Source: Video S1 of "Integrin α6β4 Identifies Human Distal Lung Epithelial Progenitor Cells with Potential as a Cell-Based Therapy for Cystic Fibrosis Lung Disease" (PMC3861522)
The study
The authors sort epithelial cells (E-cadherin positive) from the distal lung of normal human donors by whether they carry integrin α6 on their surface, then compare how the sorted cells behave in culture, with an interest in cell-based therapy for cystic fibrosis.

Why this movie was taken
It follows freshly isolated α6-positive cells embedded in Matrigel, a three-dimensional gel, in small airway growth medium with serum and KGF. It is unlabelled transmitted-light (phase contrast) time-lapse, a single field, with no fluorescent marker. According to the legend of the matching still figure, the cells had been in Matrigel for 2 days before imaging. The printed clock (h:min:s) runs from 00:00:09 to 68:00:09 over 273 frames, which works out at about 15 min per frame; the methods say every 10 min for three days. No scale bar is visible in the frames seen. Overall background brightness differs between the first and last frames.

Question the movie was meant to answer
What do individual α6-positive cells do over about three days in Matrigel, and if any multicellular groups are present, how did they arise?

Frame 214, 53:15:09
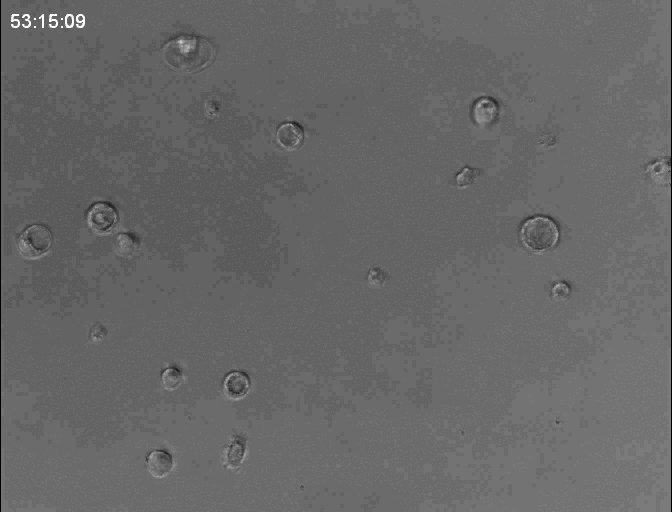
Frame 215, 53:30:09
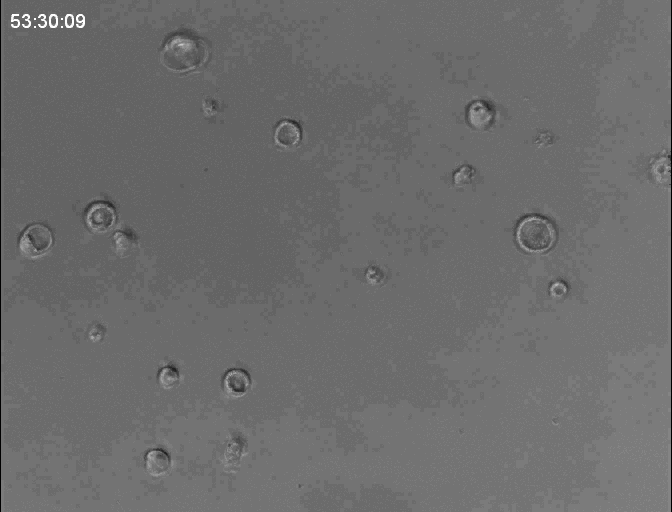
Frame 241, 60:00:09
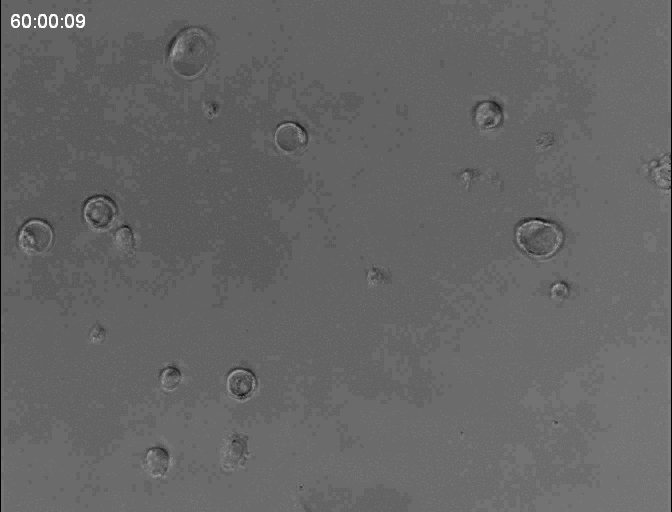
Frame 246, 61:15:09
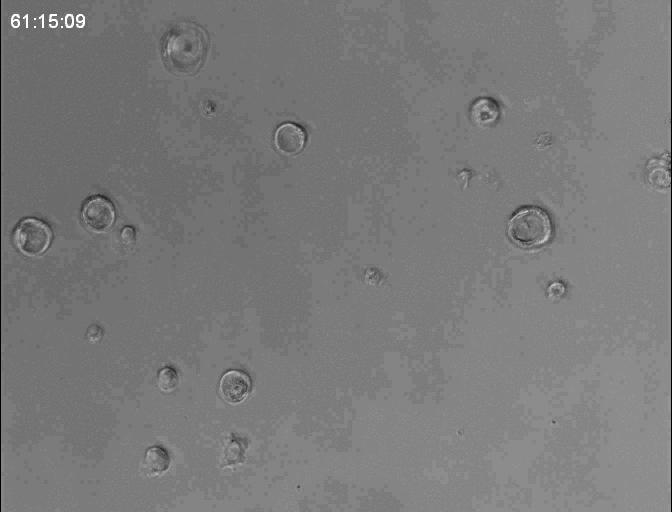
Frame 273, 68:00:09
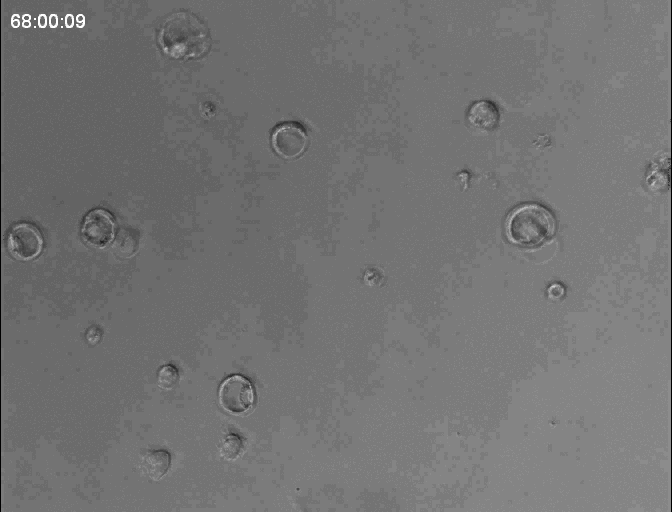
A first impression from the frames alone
A granular body acquires one large clear cavity within about two hours and keeps it for some 17 hours. At 48:30 the body is granular with no large cavity. By 50:30 a single smooth, round clear space fills much of it and the granular cytoplasm forms a cap on one side. The whole body is then oval, and it becomes round by about 53:15 as the space persists. So fast a start, followed by long stability, does not look like blebbing or gradual hypertrophy. Inference: small vesicles or a preformed apical compartment may have fused and then been inflated by fluid. One cell holding an intracellular lumen, or very few cells around a true lumen, would both fit. No daughters are seen before it appears.

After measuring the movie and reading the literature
A small lung-cell body opens a lasting cavity
In one film of human lung cells in gel, 4 of 18 bodies, including the one described, opened a large clear cavity that lasted for hours, although what the cavity is and how many cells surround it cannot be seen.

What cannot be settled comes first. No nuclear, membrane, apical or fluid label and no z-stack exist, so cell number, lumen identity and fluid source are untested, and there is no second movie.

What is seen is solid. The far-left body is mottled at frames 188-193, shows two clear patches at 197-199, and has one round cavity with a granular cap from 200-203, still present at 272. The smooth interior grows from a radius of 3-4 px to 8.6 px, with its midpoint at frame 202 and a rise of about 5.7 h. The two hours given by the first reader is time to first visibility. The measure then falls after frame 240, so the cavity persists but is not constant. No brightness step falls in 190-214, and global shift is at most 0.2 px.

It is not unique, nor is it general. By frame 239 a clear cavity is present in 4 of 18 bodies. Of 15 that could be tracked, those 4 reach 7.9-11.1 px and the other 11 stay at 2.2-6.0 px; at the loosest setting one blebbing body overlaps. Of six bodies that enlarged, four were clearly hollow by then, one became so only near the end, and one is ambiguous.

Whether daughters came first is open. By eye the body is lobed with a waist between 115 and 143 and re-rounds 9-14 h before the cavity, which suggests two or more cells. Two automated tests failed to confirm this. I favour a lumen opening in a body of very few cells, at about 60%, with one vacuolated cell as the main rival.

The paper uses the movie for single-cell origin and describes colonies as solid masses. Its Fig 2C arrow marks the centre body, one of the four hollow ones, unremarked. But its one-week colony in Fig 5A is a compact cluster with no obvious lumen, and later figures show both filled and ring-like colonies. The movie covers about days 2-5 in gel, so it does not contradict a statement about mature colonies. It shows that, in these four bodies, size increase includes cavity growth.

Early lumens in human nasal organoids are the nearest published case, with hollow alveolar cysts and MDCK lumen initiation close behind. What remains new is the timed onset in four bodies of one cell type: a new case of a known kind, and modest.

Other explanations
1. One cell with an intracellular lumen or giant vacuole (about 22%). For: granular material forms one cap; two clear patches appear to become one; no second cell is proven. Against: lobed phase seen by eye only; growth of the whole body.

2. Degenerative vacuolation or oncotic swelling (about 10%). For: several neighbours bleb or fragment, and the cavity measure falls at the end. Against: intact rim and cavity for over 17 h; the fragmenting body breaks up rather than forming a lasting ring.

3. Focus or illumination effect, or a cavity already present out of focus (about 5%). For: no z-stack; frame-to-frame appearance varies (200-203). Against: average rise over about 6 h, no brightness step in 190-214, and 11 of 15 tracked bodies do not change this way.

4. Joining of separate cells (about 3%). Against: no neighbour reaches the body in the sampled crops. Not excluded before frame 1, because imaging began after 2 days in gel.

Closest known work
Nearest: PMC7349680 (opened passages), human nasal epithelial organoids. Same: human airway cells in 3D culture, lumens visible as early as day 3 and in most samples by day 7; here about day 4, counting 2 days in gel. Differs: nasal cells, no frame-by-frame onset in a single few-cell body in the passages read. Left as new: only the timing and look of onset in 4 of 18 bodies of sorted α6+ distal lung cells.

PMC2653231 (opened passages): human alveolar type II cells form hollow cysts in Matrigel by aggregation and hollowing without proliferation. Aggregation is not seen here.
PMC13547361 (opened passages): MDCK vacuolar apical compartments fuse at cell contacts to start a lumen, shown with markers and electron microscopy. Same idea as proposed by the first reader; untested here.
PMC4822036 (opened passages): MDCK lumen start is coupled to the first division.
PMC8145967 (opened passages): pig α6β4+ distal lung cells form colonies from a single cell; no lumen timing found.
PMC3861522 (opened): source paper.
Other hits were read only as search openings.

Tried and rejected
Results against or unusable: (a) bright-core shape test for division: control ratios as high. (b) Whole-mask aspect ratio and solidity: 1.3-1.4 against up to 1.3 in controls, no separation. (c) Sigmoid fits for right and top poorly constrained, and meaningless for bottom, upper-right and still bodies; only far-left and centre (t50 frame 224, 3.6 h) usable. (d) Cavity measure at the loosest threshold: 'blebby' overlaps the hollow group. (e) Cavity radius falls after frame 240. (f) Early areas of 'bottom' and left-pair are inflated by merged masks, so their growth is judged from crops. (g) Area jump at 242 is an imaging step. (h) First crops off-centre, repeated. (i) Numeric part of a check printed nothing and was rerun as a check. (j) Fig 5A compact colony. My earlier wording that growing bodies in general hollow, and that the paper's sentence is contradicted, is withdrawn.

